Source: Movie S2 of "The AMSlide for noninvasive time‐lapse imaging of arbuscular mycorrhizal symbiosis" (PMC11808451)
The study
The authors built a small 3D-printed, coverslip-bottomed growth chamber in which intact rice plants grow in sand with arbuscular mycorrhizal fungi, so that colonised roots can be imaged repeatedly by confocal microscopy without uprooting or cutting them.

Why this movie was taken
It shows the chamber used on a scale of hours. A root of an eGFP-SCAMP rice plant colonised by the fungus Rhizophagus irregularis was imaged in AMSlide 3. Green is eGFP-SCAMP, a plant protein under its native promoter that marks the plasma membrane of colonised cells and the plant membrane around arbuscules (the branched fungal structures inside root cells); the fungus itself is not labelled. Single panel; each image is a maximum intensity projection. Images were taken every 4 h for 12 h, with hours printed top left. Frames appear to cross-fade between time points, and the last one blends back towards 0 hours. Scale bar 20 µm.

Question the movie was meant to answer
Does the eGFP-SCAMP signal in arbuscule-containing cells change over 12 hours, and if so, how and where?

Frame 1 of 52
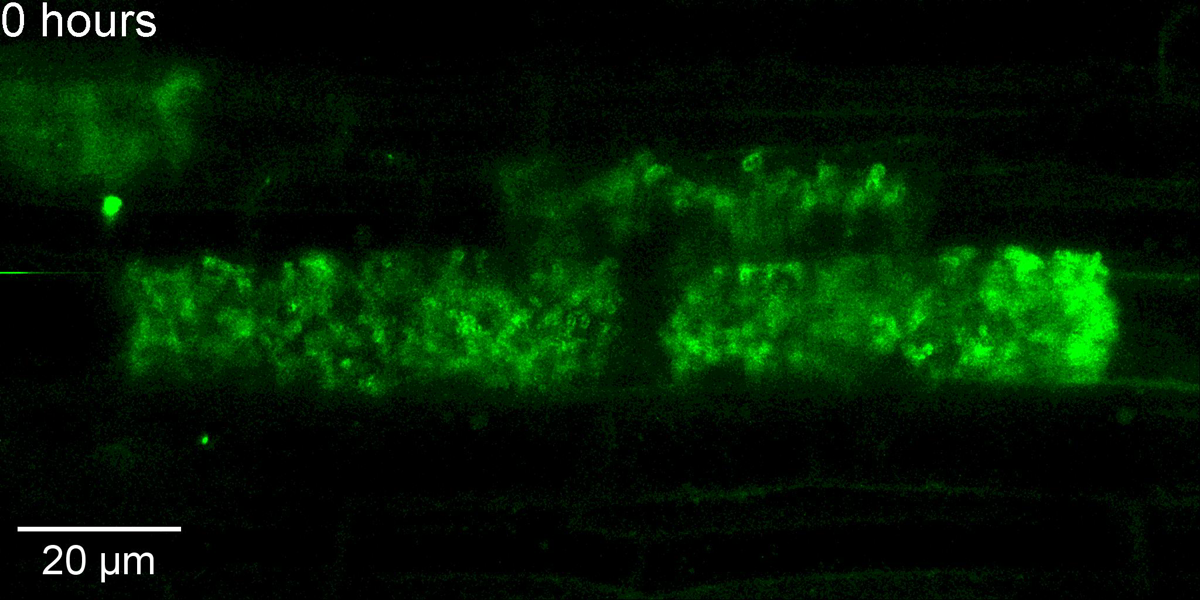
Rice cortical cells are hosting *Rhizophagus irregularis* here. In this symbiosis a hypha crosses the cell wall but not the plasma membrane, then branches into an arbuscule while the plant builds a periarbuscular membrane around every branch. Across that interface the plant takes up phosphate and supplies lipids and sugars. Building it takes heavy, targeted secretion, and SCAMPs are secretory carrier proteins that cycle between the cell surface and internal membranes, so eGFP-SCAMP reports the plant's side of the arbuscule. In rice most arbuscules form and collapse within one or two days (PMC13282384), so 12 hours could catch part of that turnover.

At the start, two neighbouring cells in one cortical file carry labelled membrane along about 60 and 56 µm, while most surrounding cells show only faint outlines, as expected for a marker enriched in colonised cells. The fuller cell is filled nearly from cross-wall to cross-wall, and its small rings and lobes probably mark membrane wrapped around fine branches, the mature pattern. Its neighbour is uneven: signal is diffuse mid-cell but packed into bright clumps at the far end, beyond which the labelled side walls continue, so its arbuscule may not fill the cell. That could be dense branching, local membrane accumulation or early collapse; a single projection cannot say which. An adjacent file holds a dimmer cell with ring-like profiles, perhaps a sparser arbuscule or one only partly within the imaged depth, and a more distant cell is diffusely labelled.

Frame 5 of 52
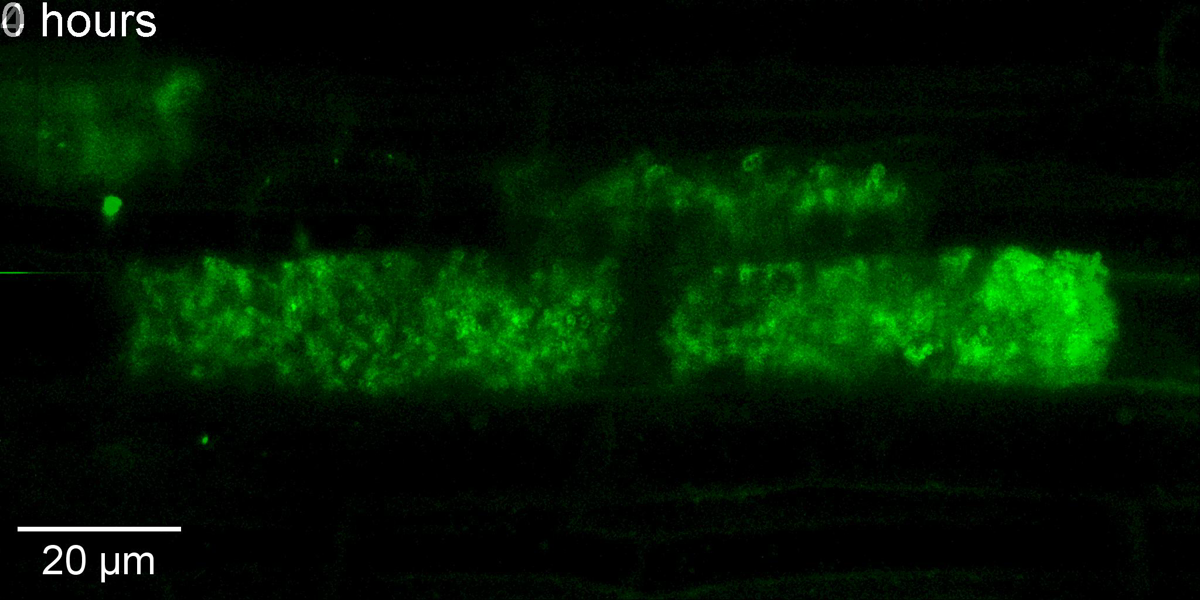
The colonised cells already appear to be withdrawing labelled membrane from their ends. This frame blends the 0 and 4 h images, so its softer texture and intermediate brightness are not a real stage, and it supports only a comparison of the two. The fuller cell's outer end and the neighbour's end facing it both dim evenly, by about 30%, with no new structure beneath, as expected where the 4 h image has little eGFP-SCAMP. The cell centres keep their brightness. An arbuscule drawing back from its host's end walls would look like this, though a slight focus shift could also dim the ends.

Inside, the change is uneven. At the clumped end of the second cell, eGFP-SCAMP is spreading into the gaps between the brightest patches, while the outermost patch is less dominant. The fuller cell's centre gains new small spots among the old ones. Branch movement or SCAMP trafficking could do each of these. A hooked profile mid-cell and several rings in the adjacent file persist, but the rings may come only from the 0 h image.

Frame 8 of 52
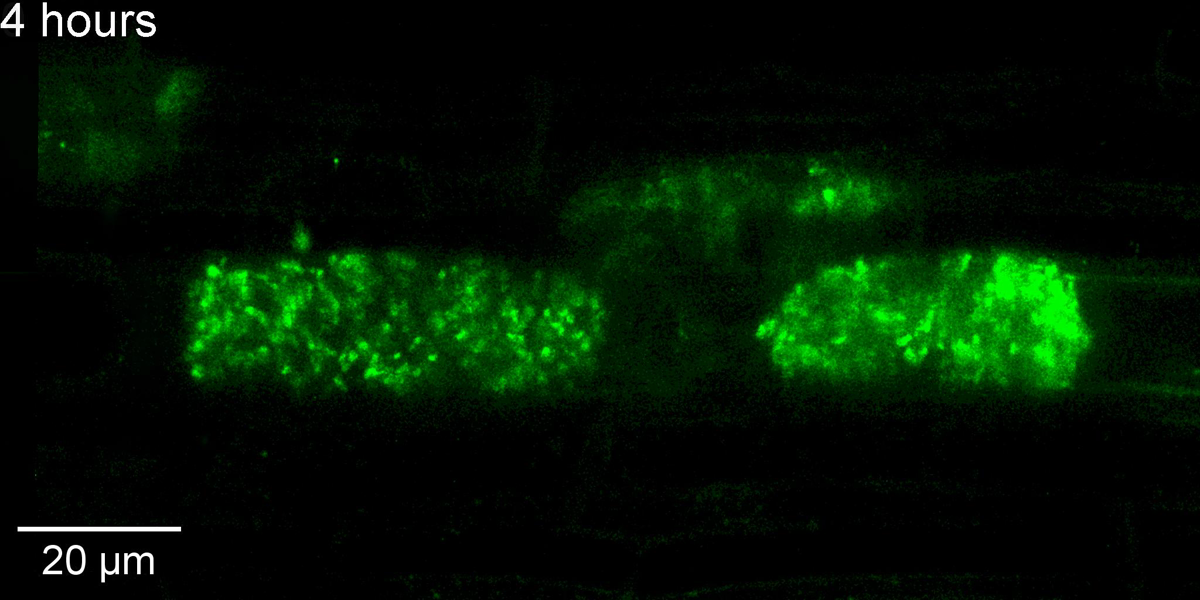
The colonised cells have lost labelled membrane from their ends within 4 h, fitting early arbuscule collapse, which in rice is recognised by clumped branches retracted from the cell boundary (PMC13282384). In the fuller cell the eGFP-SCAMP domain shortens from about 60 to 51 µm, mostly at the end away from its neighbour. In the neighbour it falls from about 56 to 41 µm, retreating from both ends, more from the end facing the fuller cell. Width barely changes.

The hooked profile stays put and the walls around these cells move less than about 1 µm, so the field has not simply slid; membrane disappears or withdraws from the ends while the centre holds. What remains in the fuller cell is in discrete, brighter spots, and the adjacent-file cell has lost most rings while gaining a compact clump. The diffusely labelled cell farther away also dims, leaving one compact bright patch. The spots could be fine-branch tips, where SCAMP is known to be strongest, fragmenting periarbuscular membrane or endocytic retrieval. Protoplast shrinkage from water loss, or a shallower focal range, could also clear the ends.

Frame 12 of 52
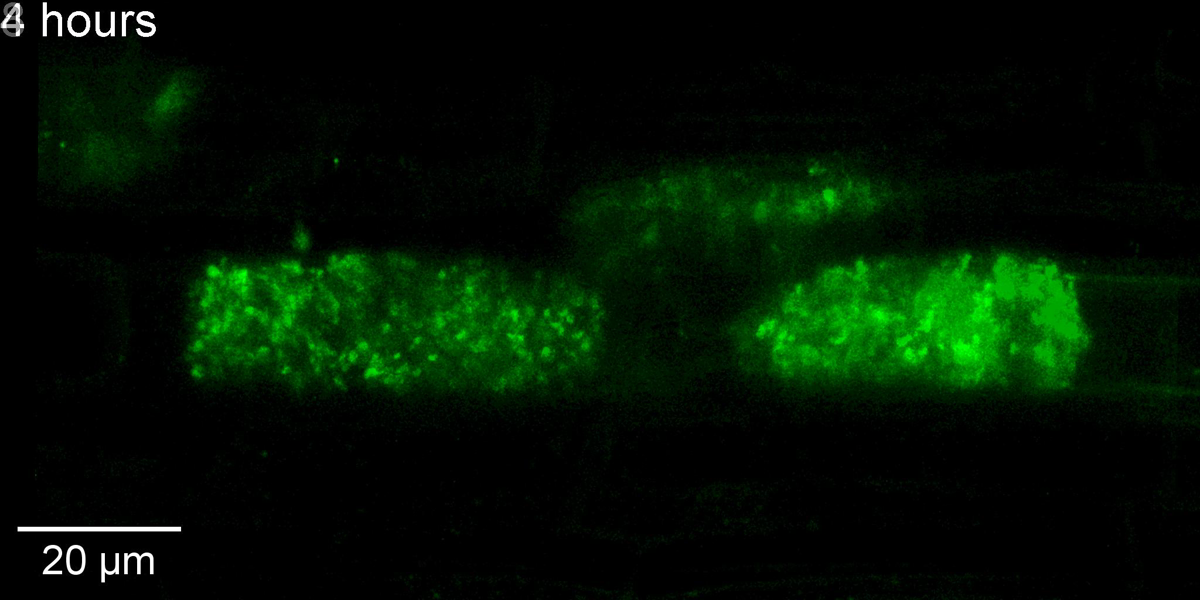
The second colonised cell's dense clump of periarbuscular membrane appears to be moving inward between 4 and 8 h, away from its far end. This early blend of the two time points still carries the 4 h pattern, but the outer 10 µm of the far end fades almost evenly, with little new signal beneath, while a dense block appears about 10 µm nearer mid-cell. The incoming block resembles the 4 h clump in size and overall form, so the arbuscule is more likely contracting with its clump than losing SCAMP at one end and gaining it elsewhere, although fine detail does not match well enough to prove identity.

Part of this movement belongs to the tissue. Walls beside these cells also appear about 4–5 µm farther along in the same direction, as does the adjacent-file clump, and faint label just beyond the 4 h edge facing the fuller cell fits that shift rather than regrowth. In the fuller cell, eGFP-SCAMP dims evenly over the 6–7 µm nearest its neighbour, so its domain is shortening there too, at least partly with the shifted wall.

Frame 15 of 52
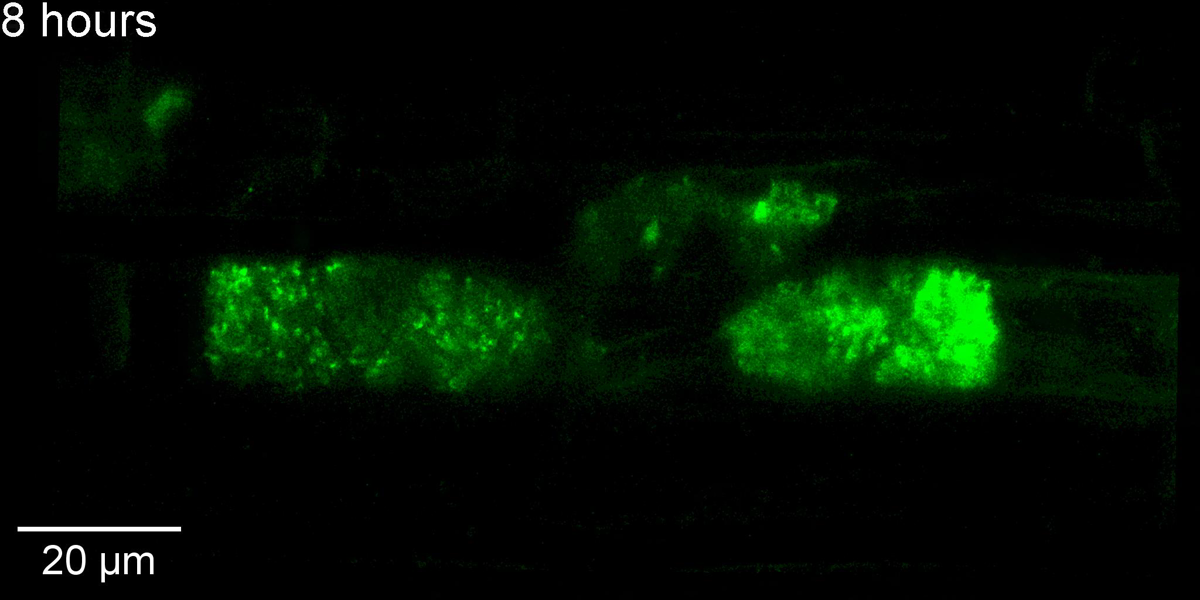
Both bright cells' arbuscules now occupy still less space, and collapse looks likely. The fuller cell's eGFP-SCAMP domain shortens from about 51 to 41 µm by 8 h and its neighbour's from about 41 to 33 µm. The tissue itself has changed, however. The cross-wall at the fuller cell's outer end hardly moves, while the wall between the two cells shifts about 5 µm toward it, so the fuller cell measures about 57 instead of 63 µm between walls. Root bending or tilt, or a different depth across a slanted wall, could do this. Relative to its cell, the fuller cell's arbuscule falls from about 80 to 72%, so much of its apparent retreat beside the neighbour is shared with the wall.

The neighbour shows clearer collapse. Its far end retreats about 11 µm, roughly twice the local shift, with its dense clump now at the new end and only slightly brighter. Periarbuscular membrane is therefore probably carried inward as branches draw together, with little sign of extra SCAMP. In the fuller cell the spots become finer and fewer and a dim band opens mid-cell. The adjacent-file cell condenses into a compact clump with dim remnants. Without a fungal label, branch collapse remains inferred.

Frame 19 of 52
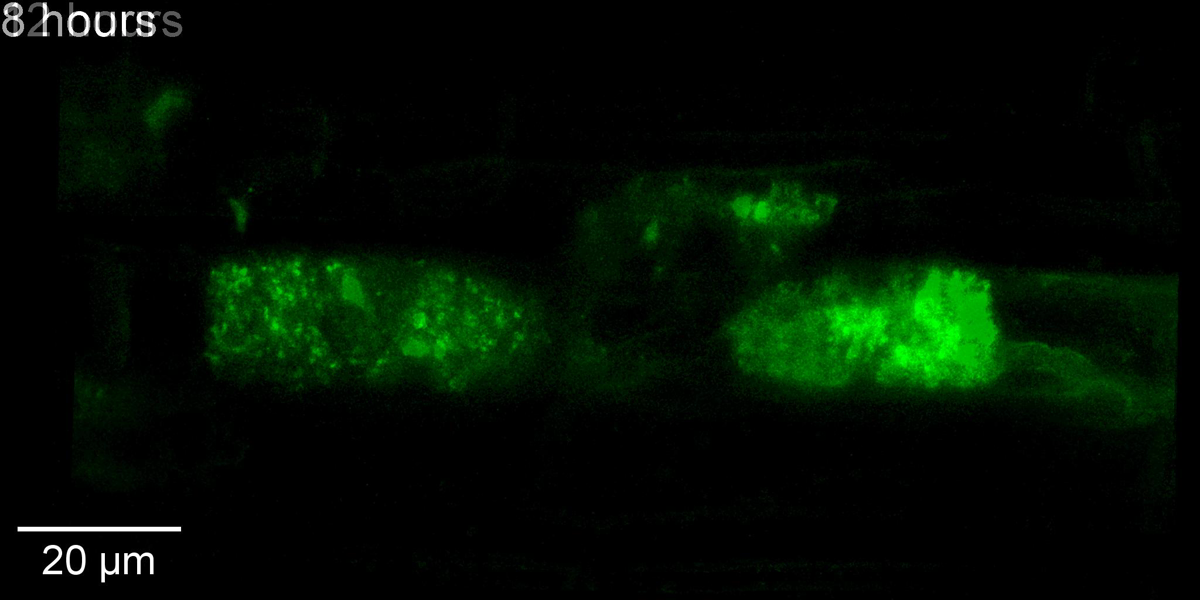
The colonised cells appear to keep consolidating their periarbuscular membrane between 8 and 12 h, into fewer, denser aggregates. This is an early blend of the two images, so only newly appearing or fading features are informative. In the second cell, the dense far-end patch fades to an almost even level over its outer 4–5 µm, while eGFP-SCAMP strengthens mid-cell, consistent with another step inward from that wall. In the fuller cell, a compact wedge emerges in the formerly dim central band and rounded clumps appear among the spots. Collapsing branches probably bring membrane together, though renewed SCAMP delivery could look similar.

Beyond the second cell's dense end, a thin, wavy labelled profile appears, perhaps host plasma membrane pulled from the wall or membrane around a remaining hyphal trunk. The adjacent-file cell's clump gains a second bright patch 2–3 µm away in the same direction as the retreat, so root movement or imperfect alignment could account for part of it.

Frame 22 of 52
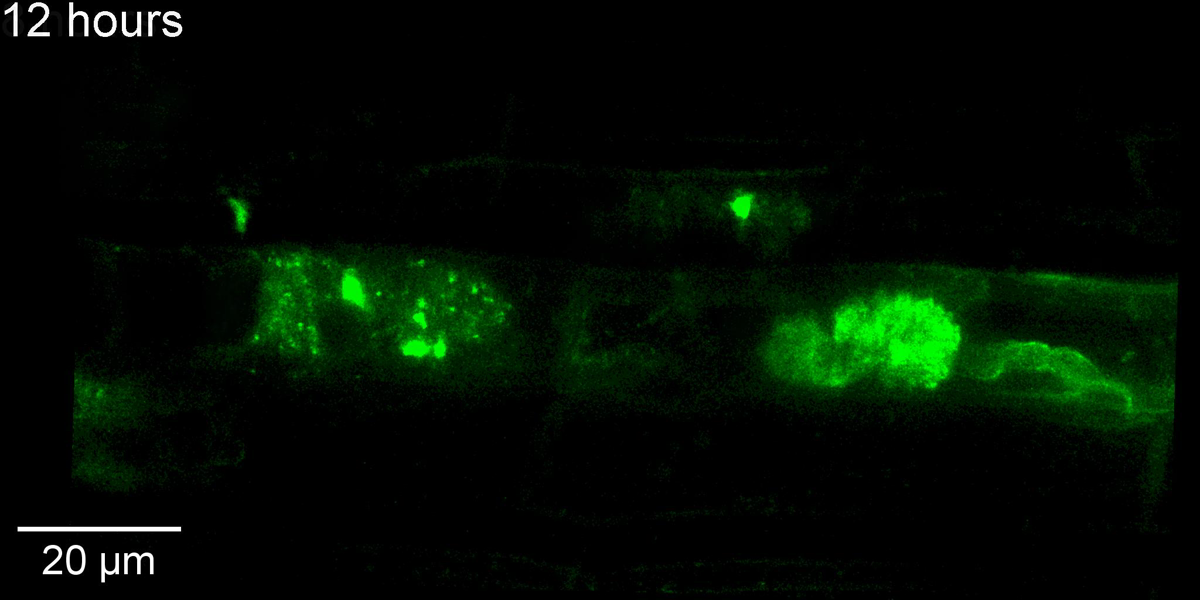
Both bright cells' arbuscules have apparently gone on collapsing. At 12 h the eGFP-SCAMP domain has shortened from about 41 to 31 µm in the fuller cell and from 33 to 24 µm in its neighbour. Both recede from both ends, while the cross-walls around the fuller cell move by no more than about 2 µm and stay about 57 µm apart. Its arbuscule now spans little more than half of its cell, and the neighbour's lies about 23 µm from their shared wall, so tissue movement cannot account for this step.

Both domains also narrow. The neighbour's pulls off one side wall into a dense rounded lobe and a dimmer one, and the fuller cell's lifts about 3 µm from the opposite side wall. The side walls beside the neighbour's emptied end brighten roughly twofold and faint strands cross the vacated space. Late-collapse rice cells are known to carry SCAMP in plasma membrane, transvacuolar strands and spots (PMC13282384), so some marker may have moved to the surface, and whole-protoplast shrinkage is unlikely. The fuller cell loses fine spots while two large bodies brighten, and the adjacent-file cell is reduced to one bright clump, probably membrane packed around collapsed branches. The wavy profile beyond the dense lobe is sharper, possibly membrane around a surviving trunk hypha. A diffusely labelled cell also appears in a file below the fuller cell while the distant labelled cell disappears; arbuscule turnover or a changed depth could explain that exchange.

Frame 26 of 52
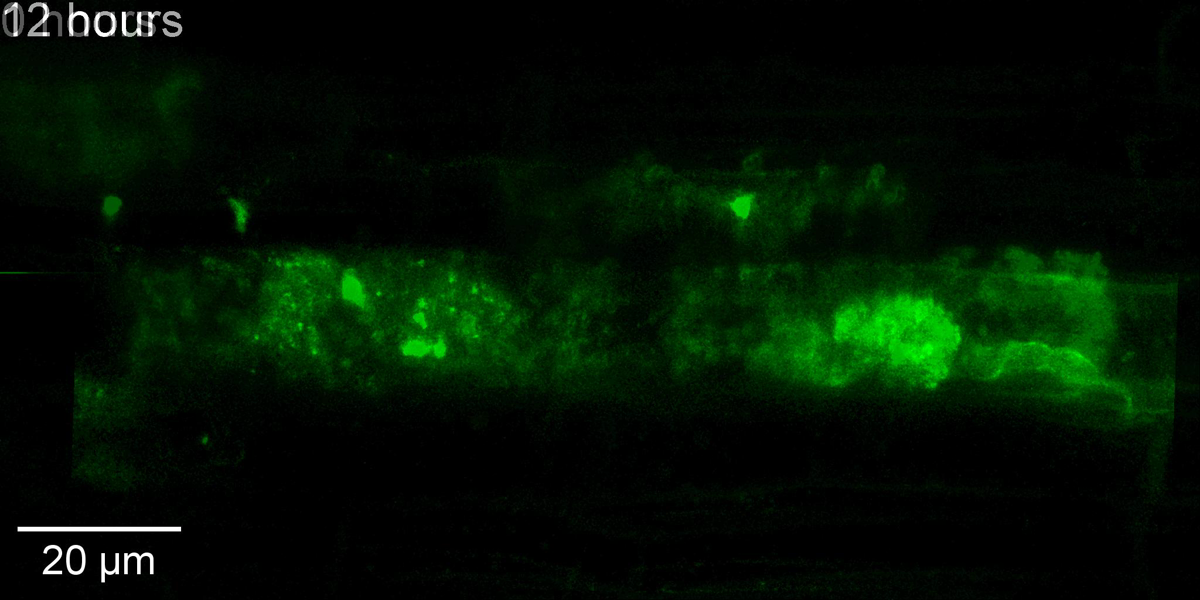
No arbuscule is regrowing here: the movie is fading from 12 h back to 0 h, so the returning membrane is the starting state. The overlay shows how much the periarbuscular domain has contracted. Each 12 h remnant sits well inside a dimmer starting outline, about 31 of 60 µm in the fuller cell and 24 of 56 µm in its neighbour, with losses at both ends. Opposing retreats at the two ends of a cell cannot come from sideways drift, which supports collapse.

The wavy profile runs through the neighbour's vacated far-end territory and slightly past the starting edge, so it may be membrane around a trunk hypha, collapsed branches or detached plasma membrane.

Three details limit how exactly the outlines compare. The wall between the two cells sits about 7 µm nearer the fuller cell's outer end at 12 h, and that cell measures about 57 rather than 64 µm between walls, far too little to explain a domain cut by half. Starting lobes extend about 3 µm beyond the 12 h side-wall label. A small bright body in the file above also lies about 16 µm from a similar body at 0 h, so it moves or is replaced and cannot serve as a landmark.

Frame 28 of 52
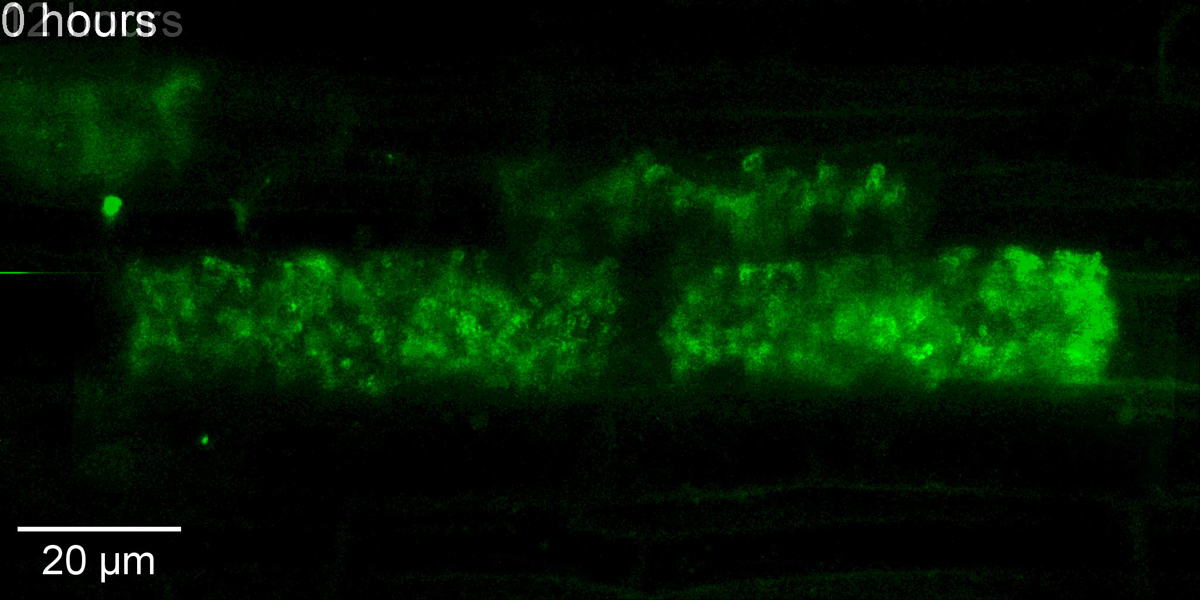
The colonised cells are not rebuilding their arbuscules; the loop has almost returned to 0 h. What this frame adds is the location of the later membrane. At the start, eGFP-SCAMP was strongest at the second cell's far end, the territory largely emptied by 12 h, and only moderate, with small rings, where the dense lobe later forms. Allowing for the several micrometres by which the tissue shifted, the lobe is still best explained as the far-end clump drawn inward as branches collapsed. The lobe is only slightly brighter than the starting clump, so it gives no clear sign of added membrane, although SCAMP retrieval or new delivery cannot be excluded. The wavy profile fades along with the 12 h image, so it either formed later or was hidden among the branches.

The adjacent-file cell regains its rings as its late clump fades, fitting the same coarsening of a sparser arbuscule. A diffusely labelled cell farther along, beyond the adjacent file, and faint walls below also strengthen towards 0 h, while the cell seen only at 12 h below the fuller cell fades. Changed depth could explain this exchange, and bleaching could explain part of the 12 h dimming, but neither readily explains a bright clump displaced inward.

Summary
Rice cortical cells host *Rhizophagus irregularis* arbuscules inside a plant-made periarbuscular membrane, the site of phosphate-for-carbon exchange. That membrane is built by targeted secretion and dismantled when the arbuscule ages. At 0 h, two neighbouring cells in one file carry eGFP-SCAMP along about 60 and 56 µm, with small rings probably marking wrapped fine branches. By 4 h the labelled domains shorten to about 51 and 41 µm, and the fuller cell's membrane becomes punctate. By 8 h they reach about 41 and 33 µm, and by 12 h about 31 and 24 µm, roughly half their starting lengths. The tissue also shifts between 4 and 8 h, and the fuller cell measures about 57 instead of 63 µm between its cross-walls. Even so, its arbuscule falls from about 94% to little more than half of the cell's length. The fuller cell ends with sparse spots and two large bright bodies. Its neighbour ends with a dense lobe, a dimmer lobe, brighter side walls and a wavy labelled profile in vacated space. The adjacent-file cell loses its rings and condenses to one clump. The most likely process is arbuscule collapse, as the movie's own legend states, with host membrane drawn inward and partly lost or retrieved. Later frames fade back to 0 h and then repeat the sequence, so they show no regrowth.

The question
Yes. eGFP-SCAMP changes from a domain filling much of each colonised cell to a smaller one made of fewer, denser aggregates. Signal leaves the cell ends first; the neighbour's bright far-end clump appears to move inward with the retreating edge, and both domains narrow by 12 h. Average brightness within the domains changes little, so much of the change is lost area rather than strong concentration. At 12 h label also strengthens along the neighbour's side walls, matching the plasma-membrane signal known from late collapse (PMC13282384). Frames 1, 8, 15 and 22 show this; the blended frames add no time points. The movie answers clearly that the distribution changes, but only partly how. Arbuscule collapse is inferred because the fungus is unlabelled. Changing depth, tissue shift, imperfect alignment and bleaching affect exact lengths and brightness, and four time points in one root cannot establish a general rate.

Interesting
1. Adjacent cells seem to dismantle their membrane differently: the fuller cell scatters into spots and a few bodies (frames 8–22), while its neighbour keeps a coherent lobe. They could differ in age, since the neighbour was already clumped at 0 h, or in endocytic retrieval. Moderate confidence in the difference, low in its cause. Test with endosome and vacuole markers, imaged every 10–20 minutes in full stacks.

2. Three nearby colonised cells condense over the same 12 h, and a more distant one dims and disappears, although arbuscule turnover is usually asynchronous across a root (PMC6224560). A shared hypha, similar age, a local host signal or imaging stress could coordinate them; because most rice arbuscules last only one or two days (PMC13282384), overlap could also be chance. Moderate confidence that they overlap, low that they are coupled. Test with many cells, a fungal label, roots imaged only at 0 and 12 h, and rice altered in arbuscule-degeneration genes.

3. A wavy labelled profile is conspicuous beyond the dense lobe at 12 h (frame 22). It could be membrane around a surviving trunk hypha, collapsed branches or detached plasma membrane. High confidence that it is present, low in its identity. Test with fungal wall staining and a trunk-domain membrane marker.

